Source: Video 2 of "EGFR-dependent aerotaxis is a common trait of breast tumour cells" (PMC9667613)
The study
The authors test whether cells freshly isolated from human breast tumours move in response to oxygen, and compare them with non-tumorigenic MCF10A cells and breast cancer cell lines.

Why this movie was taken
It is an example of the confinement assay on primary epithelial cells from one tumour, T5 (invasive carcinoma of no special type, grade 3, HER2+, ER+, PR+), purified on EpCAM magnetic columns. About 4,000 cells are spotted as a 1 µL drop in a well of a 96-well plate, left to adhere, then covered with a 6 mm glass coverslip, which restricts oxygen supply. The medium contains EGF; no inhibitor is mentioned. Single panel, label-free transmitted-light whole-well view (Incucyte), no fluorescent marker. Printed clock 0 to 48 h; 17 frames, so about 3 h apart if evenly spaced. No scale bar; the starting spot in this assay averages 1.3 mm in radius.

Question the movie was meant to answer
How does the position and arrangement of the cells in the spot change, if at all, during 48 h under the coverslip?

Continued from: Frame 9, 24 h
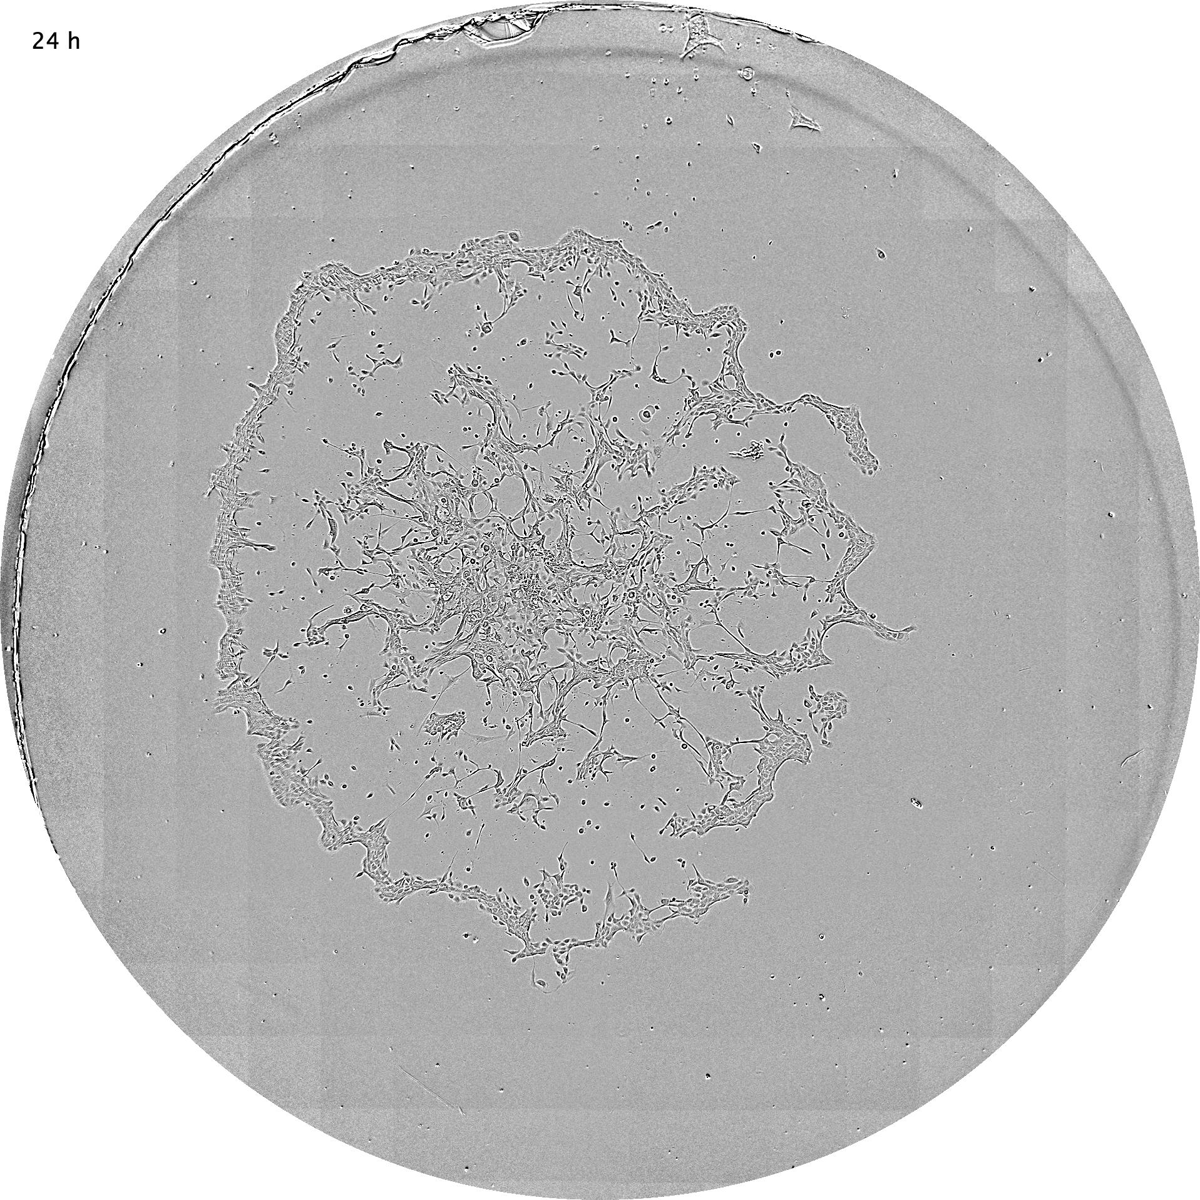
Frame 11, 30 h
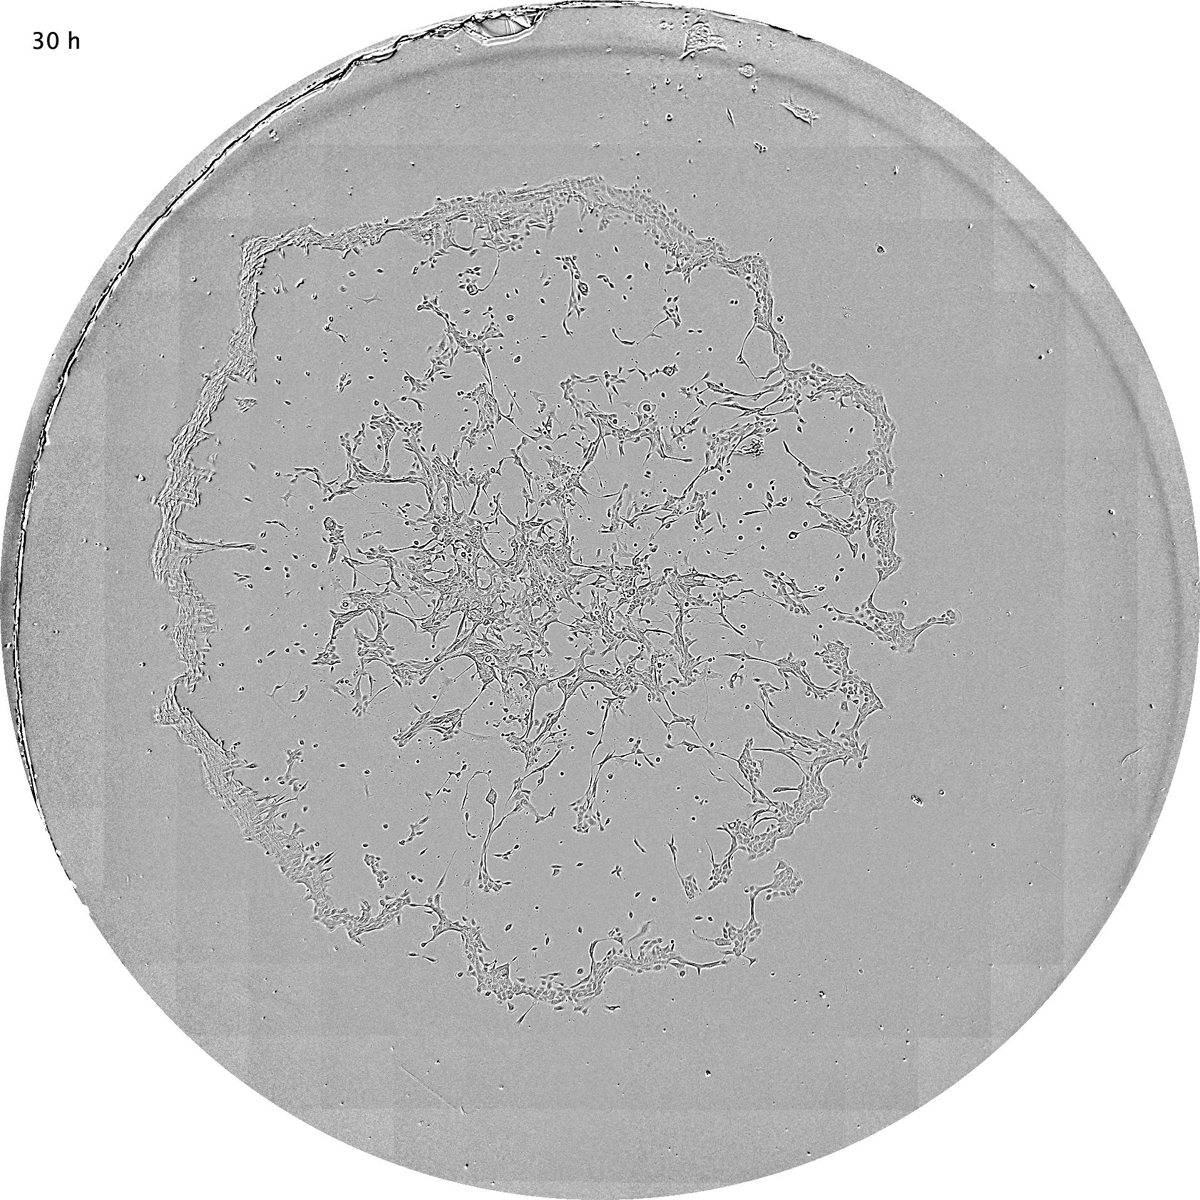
The tumour cells' front is repairing itself while it advances: mean radius grows about another 14%, just under 40 µm/h, with the arc facing the visible coverslip edge still at just over 40 µm/h. On the slower flank, the finger that had curled sideways, now the free end of an arc, has met the neighbouring segment and closed one gap, probably through renewed cell–cell contacts. The island that was detached at 24 h has also rejoined the segment advancing beside it. Repair is incomplete, because the lower break persists and another separates the base of the second finger from the segment below. That second finger still projects outward ahead of its neighbours, joined to the arc above it by only a thin bridge.

The fast arc hardly slows on nearing the rim, consistent with oxygen guidance but not proof of it. The interior is not simply stranded either. Its network is loosening, and one cluster toward the fast arc moves outward at least as fast as the front. Some inner cells thus remain motile and may still sense direction, although random movement into open space cannot be excluded.

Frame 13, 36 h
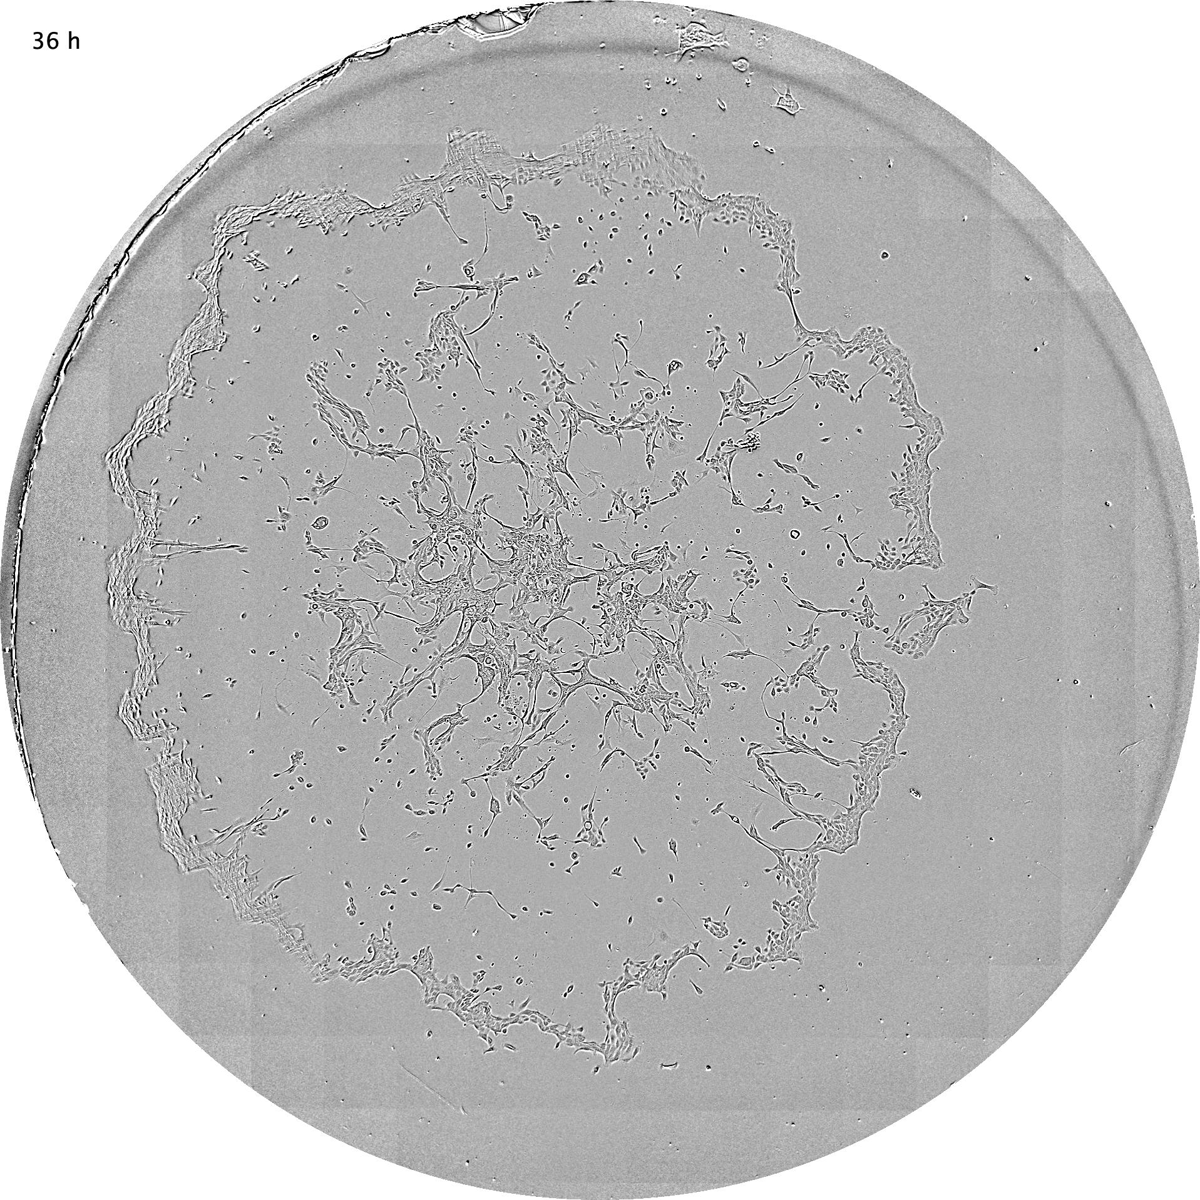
The tumour cells' front keeps its pace, and the slow flank has nearly caught up: mean radius grows about another 11%, roughly 35 µm/h. The upper part of that flank now approaches the speed of much of the arc facing the visible coverslip edge. Rejoined cells and fewer inward tethers may have restored its traction or its local oxygen gradient, so proximity to that edge is unlikely to be the main control.

Cohesion is still being remade. The lower break has closed, but another has opened beside it, and the second finger has detached yet advances as a separate multicellular island, so small groups can move outward without the ring.

Behind the fast arc, now thin and scalloped, a strand about 0.45 mm long trails inward. It is made of several elongated cells in two converging bundles, too long to be one cell's rear process. It lengthens because its inner end barely moves while the arc draws its base outward, so cells there probably stay attached to both the substrate and the arc. Most of the core still lags, and the inner cluster that kept pace before has stalled after moving until 33 h. A neighbouring multicellular strand, however, has swung outward faster than the front, so inner cells differ in how they move.

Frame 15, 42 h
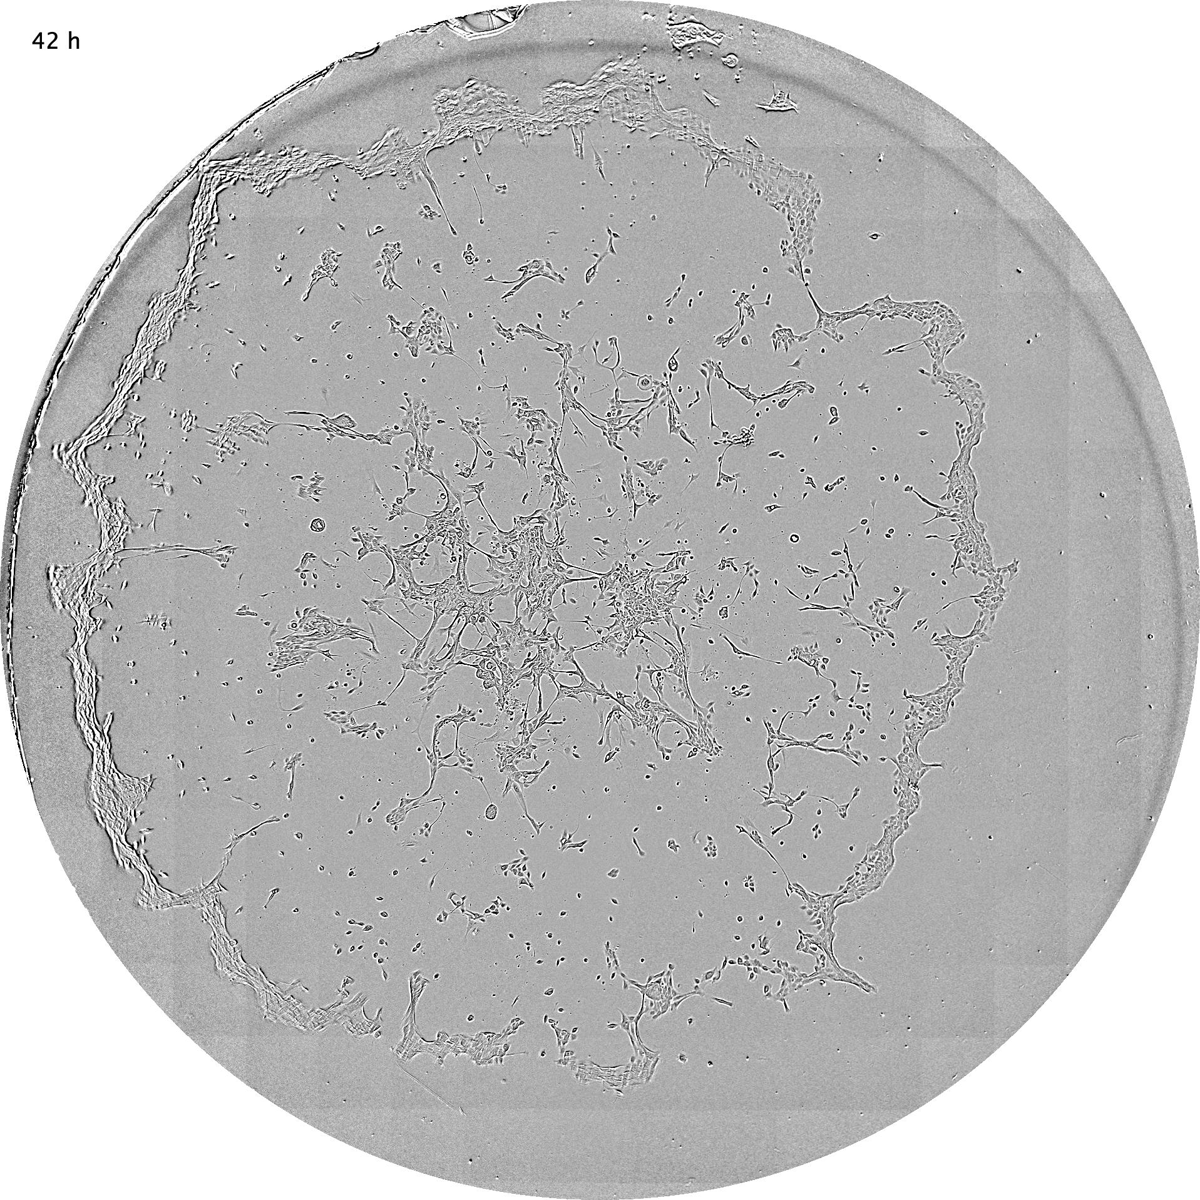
The tumour cells' front has reached the visible coverslip edge, with no sign of slowing before contact. Mean radius grows about another 10%, still near 35 µm/h. One corner of the fast arc now touches that edge, and the band beside it has pulled nearly straight between its leading points, which suggests tension carried through cell–cell junctions. Reaching the better-oxygenated rim fits aerotaxis, but so would outward motility without oxygen sensing.

The detached island has fused with neighbours on both sides, making the opposite flank continuous. At the colony pole between these flanks, the reverse happens: the band splits into short pieces and moves at roughly half the mean speed. Local continuity and speed thus still vary together, though which drives which is unclear.

Inside, the multicellular strand facing the fast arc continues to swing outward, its tip gaining radius about as fast as the front, and a cluster has separated beyond its end. The long trailing strand behind the arc has stretched further, its inner end still almost fixed.

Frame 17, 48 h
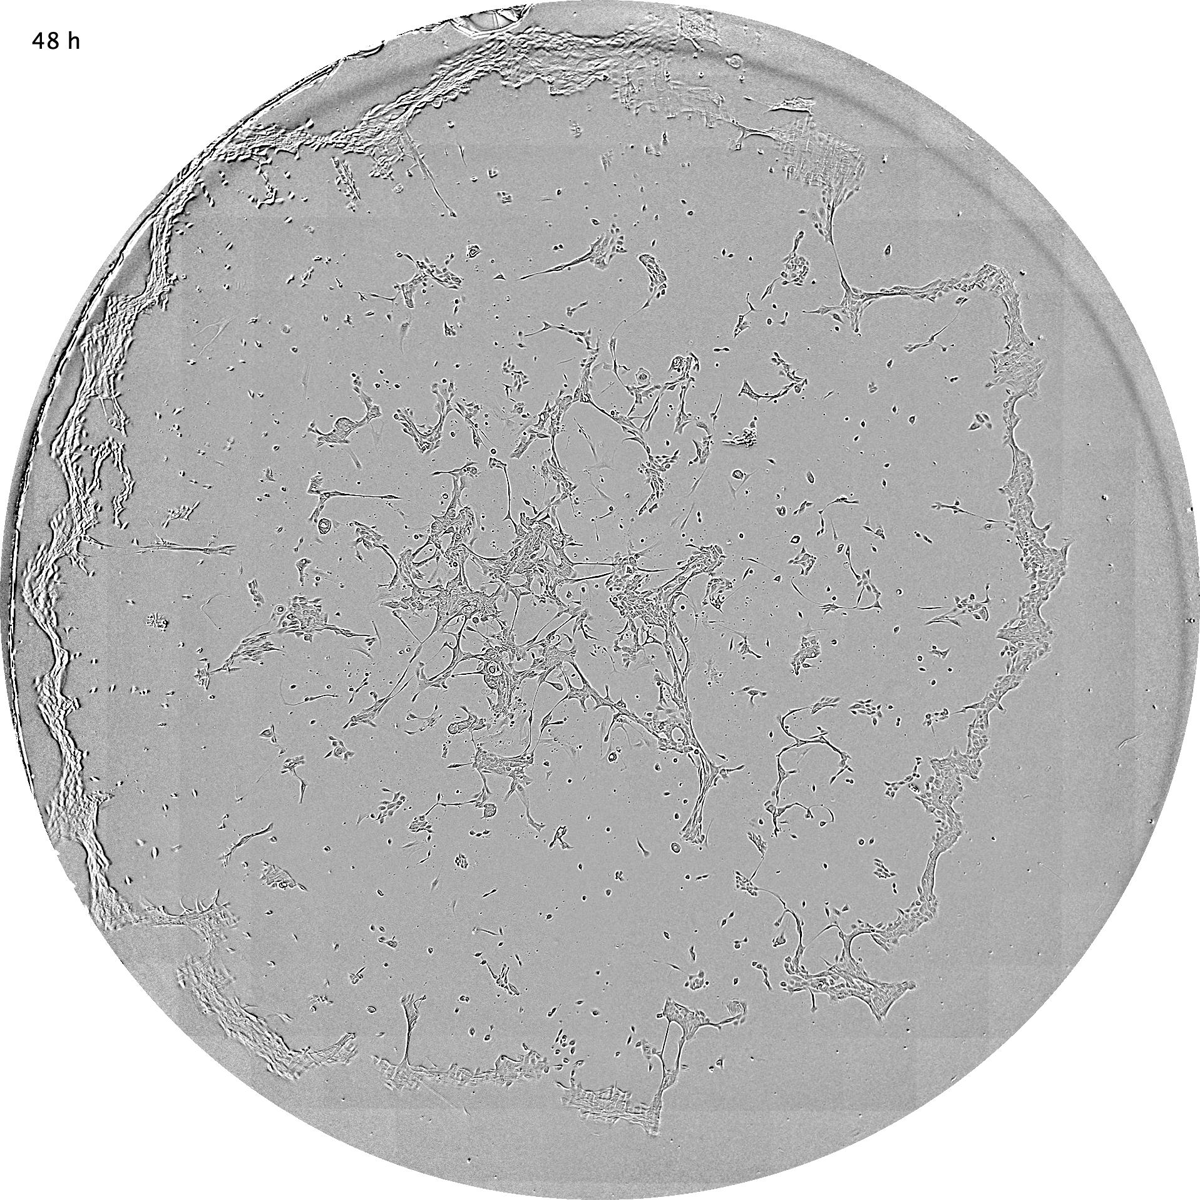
The tumour cells' front is now confined on one side and still migrating on the other. Along the fast arc, leading points have nearly stopped close to the visible coverslip edge, while the recessed stretches between them catch up, so the band flattens along it. A weaker gradient in better-oxygenated medium could remove their cue, but the edge may simply block them. The opposite flank, still in free space, holds just over 40 µm/h; mean growth falls to roughly 7%.

Cohesion remains dynamic: the fast arc opens beside its corner at 45 h and is whole there again by 48 h, pole fragments briefly join and then part, and the arc loosens from its lower neighbour while shedding strands and single cells inward. The long trailing strand has been pulled to fine threads at its base and has all but parted from the arc, as expected if its cells hold the substrate more firmly than the moving band.

The inner strand I described at 42 h as keeping pace has broken up, so its outward movement was not sustained. Over 48 h, a compact spot has become a patchy ring about three times as wide around a residual core: strong evidence for collective outward migration that fits aerotaxis, though without oxygen measurements or a control here it cannot prove it.

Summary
These primary breast tumour cells turned a confined colony into a travelling ring. Thousands of respiring cells under a coverslip should deplete oxygen locally, producing a gradient that rises outward and that moving cells could renew as they go; EGF supports their motility. At 0 h the cells formed a patchy, compact spot. By 3 h they were spreading on all sides, and by 6 h marginal cells had joined into an almost closed band a few cells thick. The front then advanced at roughly 35–40 µm/h until about 42 h, with no sustained slowing. From 12 to 24 h it drew away from the core, snapping most tethers, so its cells probably generate their own traction. From 18 h the band repeatedly broke and rejoined as its circumference grew. At 42–48 h the arc beside the visible coverslip edge nearly stopped there, while the opposite flank kept moving. A thinning, branched network of spread cells remained at the centre.

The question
The arrangement changes clearly. The spot becomes an outward-moving ring (0 versus 6 h), separates largely from a residual core (24 h), and ends about three times as wide (48 h), broken in places but still multicellular. The 36 h frame shows wide expansion before contact with the visible edge, and 48 h shows the stall there. The movie therefore answers the question about position and arrangement clearly. It only partly addresses why. A cohesive band leaving its core fits aerotaxis along a self-generated gradient; in MCF10A cells, this kind of confinement produced a steep oxygen gradient at the cluster edge, and outward escape contrasted with unconfined cells (PMC6208388). Here oxygen was not measured and no unconfined control is shown. Steady speed is not decisive, because contact inhibition with motility and division can also give a constant edge speed (PMC7174381), so EGF-driven movement into free space remains possible. It shows one spot from one tumour.

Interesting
First, the ring breaks and heals, and fragmented sectors often move more slowly, yet a detached island still advanced at 36 h. Groups may need enough cells to sustain a gradient or share traction. The breaks are clear, the explanation uncertain; cut the ring with a laser while imaging oxygen, and separately block E-cadherin.

Second, the core stays behind as elongated, spread cells, while some inner groups moved outward as fast as the front or faster, but only for some hours. They may lack a lasting cue in flat, low oxygen, or be a less motile subpopulation. Their lag is certain, its cause is not; re-spot core and ring cells separately, and compare their markers and viability.

Third, a strand of several elongated cells behind the arc nearest the visible edge, present from 24 h, stretches to about half a millimetre because its inner end barely moves, then all but parts from the arc by 48 h. Its cells may hold the substrate more firmly than the moving band while keeping their junctions, with moderate confidence because their identity is unknown; image paxillin, E-cadherin and membrane labels, perturb myosin, and stain for fibroblast contaminants.

